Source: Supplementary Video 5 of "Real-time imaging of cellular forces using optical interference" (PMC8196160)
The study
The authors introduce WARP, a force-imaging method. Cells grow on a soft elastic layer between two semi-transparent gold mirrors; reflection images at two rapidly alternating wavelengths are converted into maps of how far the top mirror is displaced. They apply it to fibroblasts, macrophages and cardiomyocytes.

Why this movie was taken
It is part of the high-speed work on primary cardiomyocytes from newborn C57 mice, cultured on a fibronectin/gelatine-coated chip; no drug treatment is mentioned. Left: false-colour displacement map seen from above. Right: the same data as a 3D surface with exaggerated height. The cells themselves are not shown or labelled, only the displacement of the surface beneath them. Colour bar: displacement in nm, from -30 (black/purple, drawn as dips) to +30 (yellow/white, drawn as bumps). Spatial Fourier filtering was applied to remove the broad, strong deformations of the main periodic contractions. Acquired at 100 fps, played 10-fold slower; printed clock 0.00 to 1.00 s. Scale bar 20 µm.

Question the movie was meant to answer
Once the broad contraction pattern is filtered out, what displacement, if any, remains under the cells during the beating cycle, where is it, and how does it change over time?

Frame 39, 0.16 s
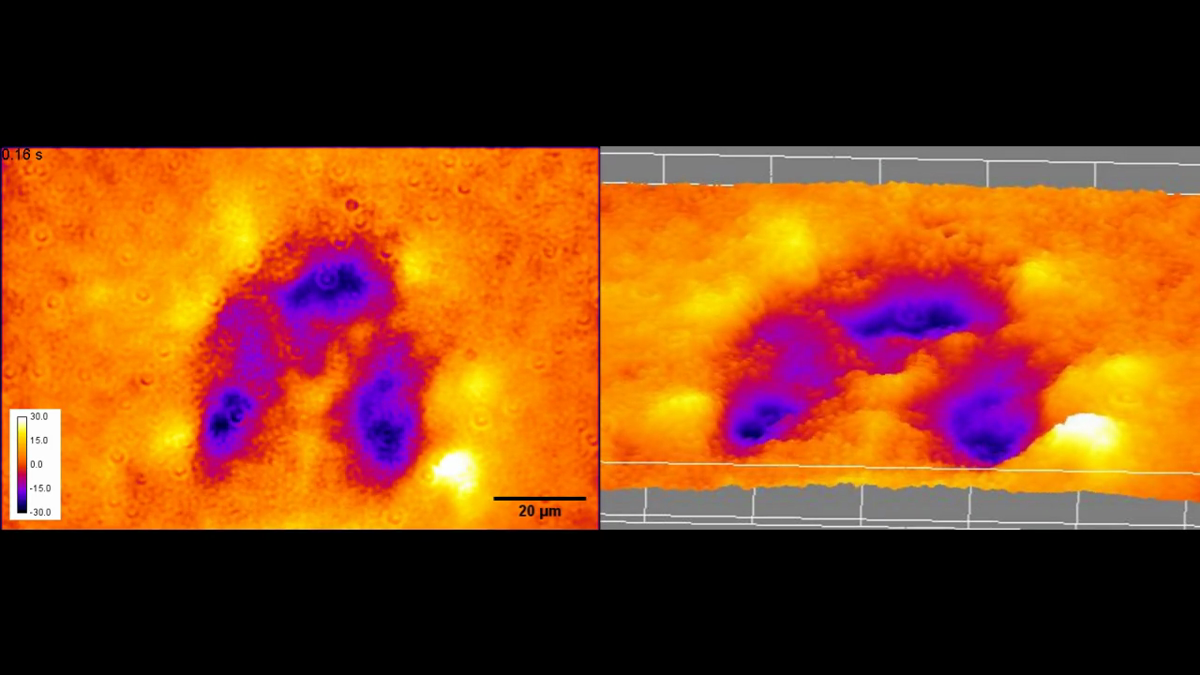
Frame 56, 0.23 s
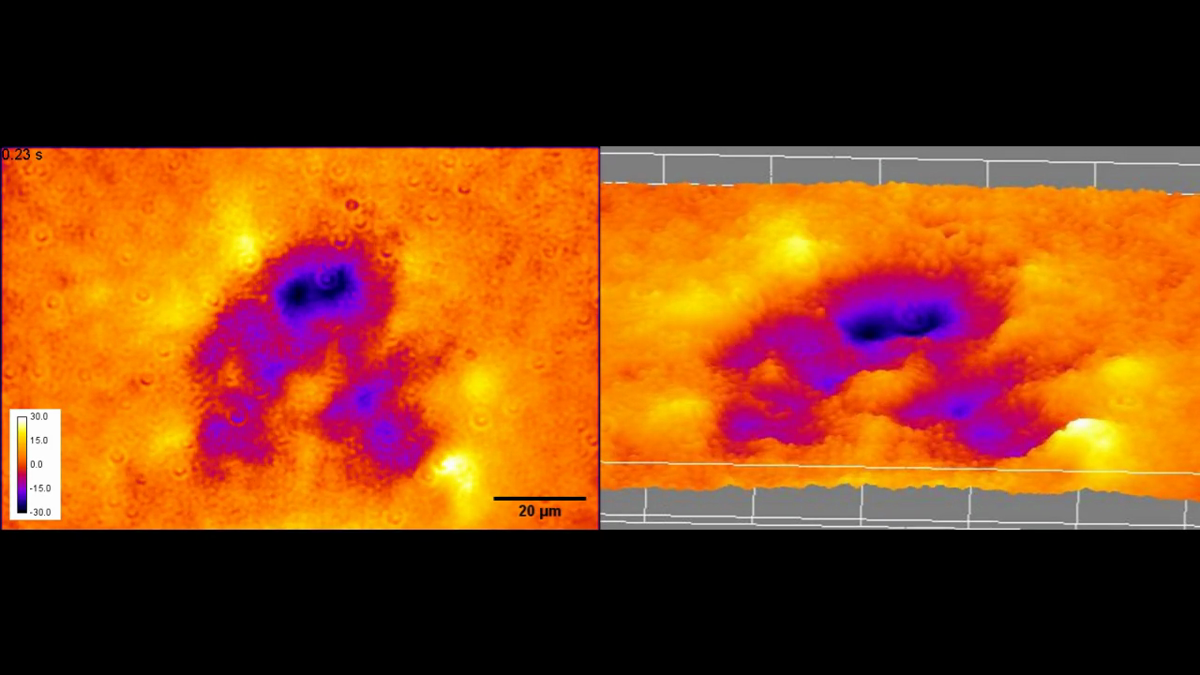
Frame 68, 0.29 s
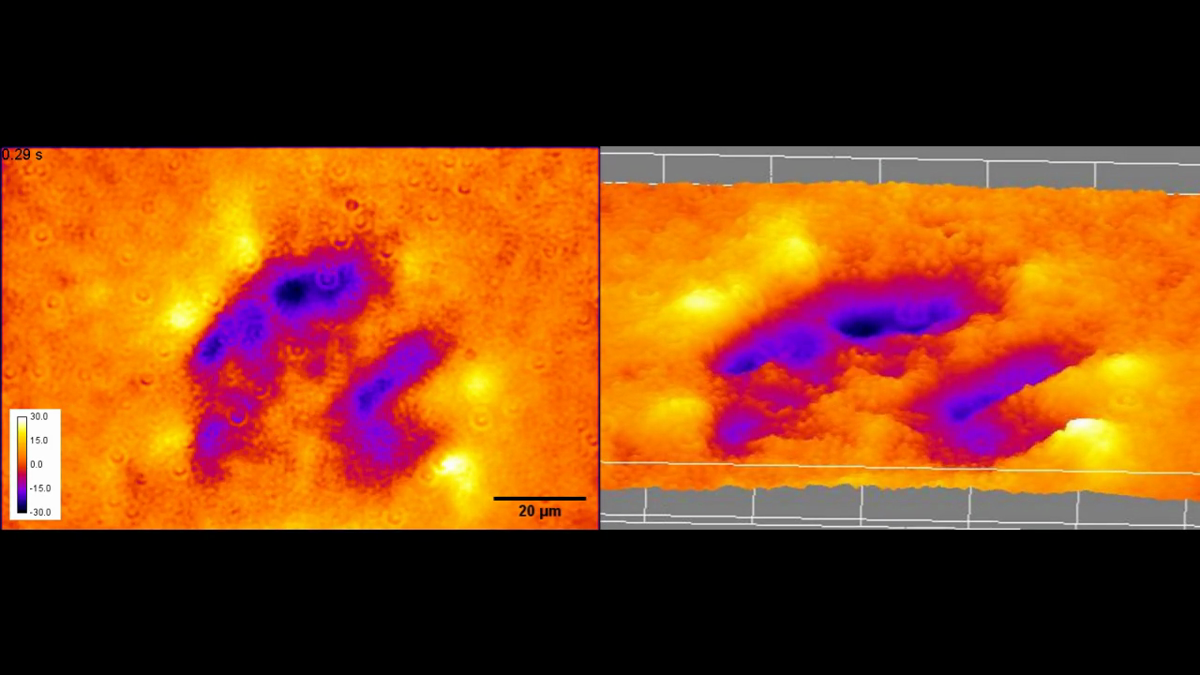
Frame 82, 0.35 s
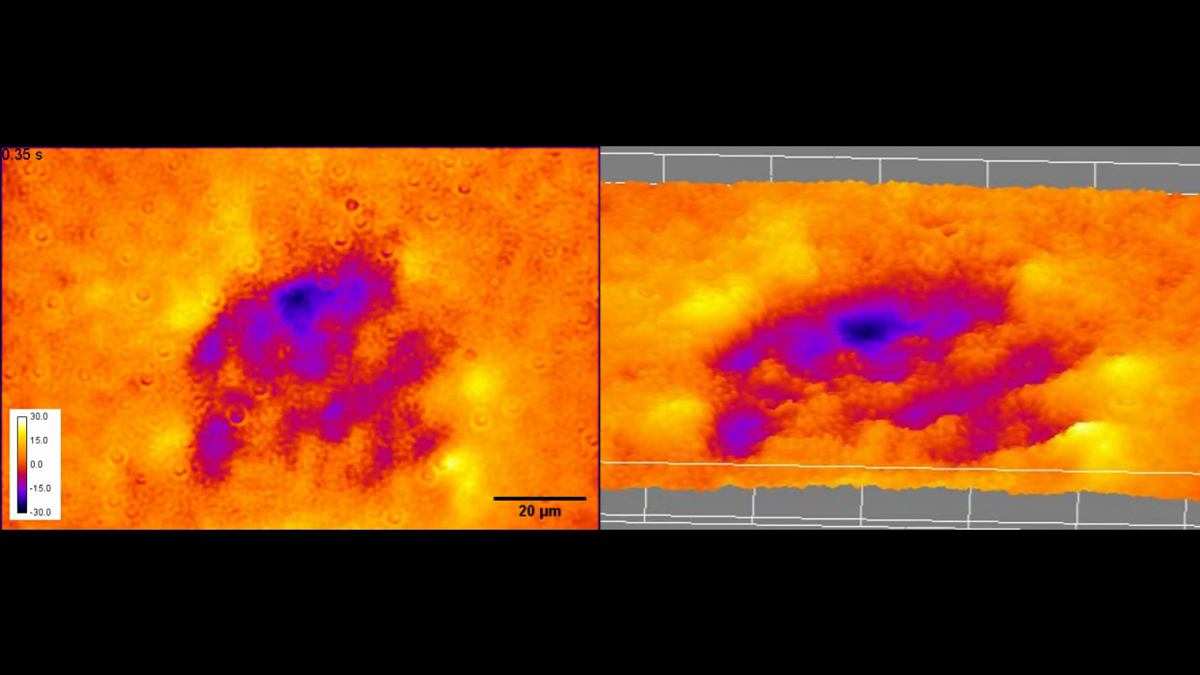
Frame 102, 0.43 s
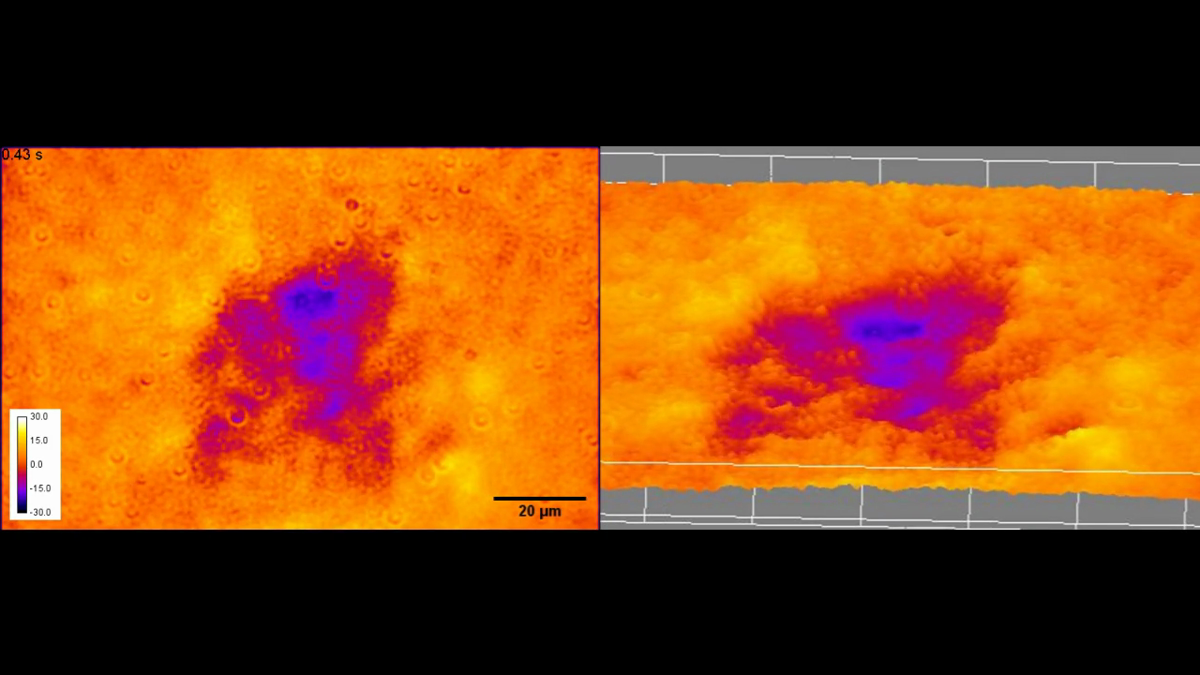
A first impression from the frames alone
A weak between-beat reload appears in both zones nearly together but only along narrow peripheral strips. Seen: from about 0.22 to 0.30 s two separated strips deepen within about 20 ms of each other, one at the outer edge of the bend and one along the shorter zone's outer arm. The lift just outside the bend grows, while the strongest lift hardly responds. Both strips fade by about 0.35 s. Inference: a spontaneous oscillation private to one myofibril bundle would not need to appear in two zones tens of micrometres apart at nearly the same time. The near-coincidence suggests a weak shared trigger, mechanical entrainment through the layer, or two bundles oscillating at similar phase after the same beat. The pattern differs spatially from the two full loadings, so it is not simply a scaled-down copy of them.

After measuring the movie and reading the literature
Small between-beat heart-cell twitch nearly coincides across regions
Once, between two main heartbeats, two patches about 43 micrometres apart under cultured mouse heart cells dipped by 14-20 nanometres within about 35 milliseconds of each other, an event the source paper already pictures.

What cannot be tested here comes first. The movie holds one reload, so its lag cannot be followed over cycles; voltage, calcium, cell outlines and unfiltered maps are not available. Cause is open.

The observation is real. Between main beats, the outer edge of the long zone's bend sinks by about 19 nm and the short zone's outer arm by about 14 nm, with troughs at 0.30 and 0.29 s, against background steps of 0.12-0.13 nm. The patches are about 43 µm apart. The bend leads by 35 ms at 20% rise, 17 ms at half-rise and 12 ms at 80%. Less than a fifth of each zone sinks more than 5 nm, while larger parts rise. The lift outside the bend grows by 8 nm, the strongest by 0.4 nm. Stricter filtering weakens but does not remove the strips.

The framing needs correcting. Fig. 5a shows this very event at 16.5 s, and Fig. 5b a small bump on a beat's tail. By clock matching, the two 'full loadings' are later bumps of the same resting-phase train; main beats lie outside the movie.

The pattern difference holds: the two strong events share a map (r = 0.93), while the reload resembles them weakly (r = 0.36, 0.27). The timing difference is weaker. Across eight sites the fastest change spans 28 ms in the reload and 8 and 21 ms in the others, but the same two strips lag by +14, +6 and -12 ms. I do not claim two timing classes.

Is there a shared trigger? The strip-arm correlation within 0-0.44 s does not beat phase-randomised data (p = 0.096), but other pairs do (inner bend-arm p = 0.016; strip-elbow p = 0.044), uncorrected. Coupling is possible, not shown. Similar phase after a common beat is the simplest account.

Video 6 gives a limited contrast. In one cell, 0 of 8 small events were shared between two spots 20 µm apart, in about 130 rest frames. Against full independence, nearby sites shift by a few nm, and a cell-2 spot dips about 70 ms before 2 of 5 first-spot events. Video 4 shows none above about 1 nm centrally.

Near-coincident diastolic contractions are known: in drug-treated rat trabeculae, onsets in adjacent cells spread over about 30 ms without an action potential and 0-1 ms with one (PMC6062622). What remains is a force map and lag for one weak event in neonatal mouse cells: a modest new case, already pictured by the authors.

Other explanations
1. Weak shared trigger (sub-threshold depolarisation or calcium release), about 22%. For: near-coincidence and the zone correlations above. Against: onset lag of 35 ms in the two strips. No voltage or calcium was recorded, so untested.

2. One travelling wave from bend to arm, about 5%. 43 µm in 17-35 ms needs about 1-2.5 mm/s; one calcium-wave abstract gives 118 µm/s. Trough order is reversed and no continuous front is seen across both zones.

3. Mechanical entrainment, about 8%. In Video 6, 86 and 60 nm events in one spot move the other spot, 20 µm away, by 0.3 nm or less. Against that reading: a nearby lift site rises 5.5 nm with one event of the second spot, another site (h4, about 12 µm from the second spot) shifts by 2-8 nm, and h4 and the second spot correlate at -0.45. A spot in cell 2 also dips about 70 ms before 2 of the 5 first-spot events (17.18 then 17.25 s; 18.94 then 19.01 s; the former lies at a rest-window edge). Different cells and geometry; coupling inside the cell is not excluded.

4. Filter ringing or tilt, about 4%. Strips survive stricter filtering, but positive flanks may be filter-made, and whether Fig. 5b is filtered is not stated.

5. Pure chance, about 1% as sole cause, overlapping with the best reading.

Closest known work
Nearest opened: PMC6062622 (passages). Rat trabeculae with isoproterenol and caffeine: onset of spontaneous diastolic events in adjacent myocytes spreads over about 30 ms without an action potential and 0-1 ms when an action potential triggers them; up to three extra contractions per beat, at about 310, 578 and 702 ms. Same: near-coincident between-beat contractions in separate places. Differs: tissue, drugs, calcium measured, no force map.

PMC8196160 (source, opened): pictures this event and attributes the class to SPOC; no inter-region timing.

PMC7687892 (passages): about 7 Hz sarcomere oscillations in warmed neonatal rat cardiomyocytes. PMC13574337 and PMC13542557 (passages): asynchronous or switching sarcomere motion. None maps substrate displacement of two zones in the passages read.

PMC5060095 (SPOC wave in a myofibril bundle): could not be opened. PMC5797104 (mechanical entrainment theory): abstract only.

Left as new: only the measured lag and the difference in map between one weak and two strong events in one recording.

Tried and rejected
The first Video 6 decode and first Video 4 decode used wrong colour-bar rows and were replaced by checks. A circular-shift test in a check for 0-0.44 s wrapped onto zero lag and was replaced by a check. Decoded volumes (10-27 µm³) do not match the Fig. 5b axis (0.07-0.58 µm³) for an unknown reason, so only shape is compared. Video 6 sampling of about 34 ms cannot resolve the lags at issue. An earlier claim that the later events are cleanly synchronous and the reload is not was narrowed after comparing the same strip pair in all three events.

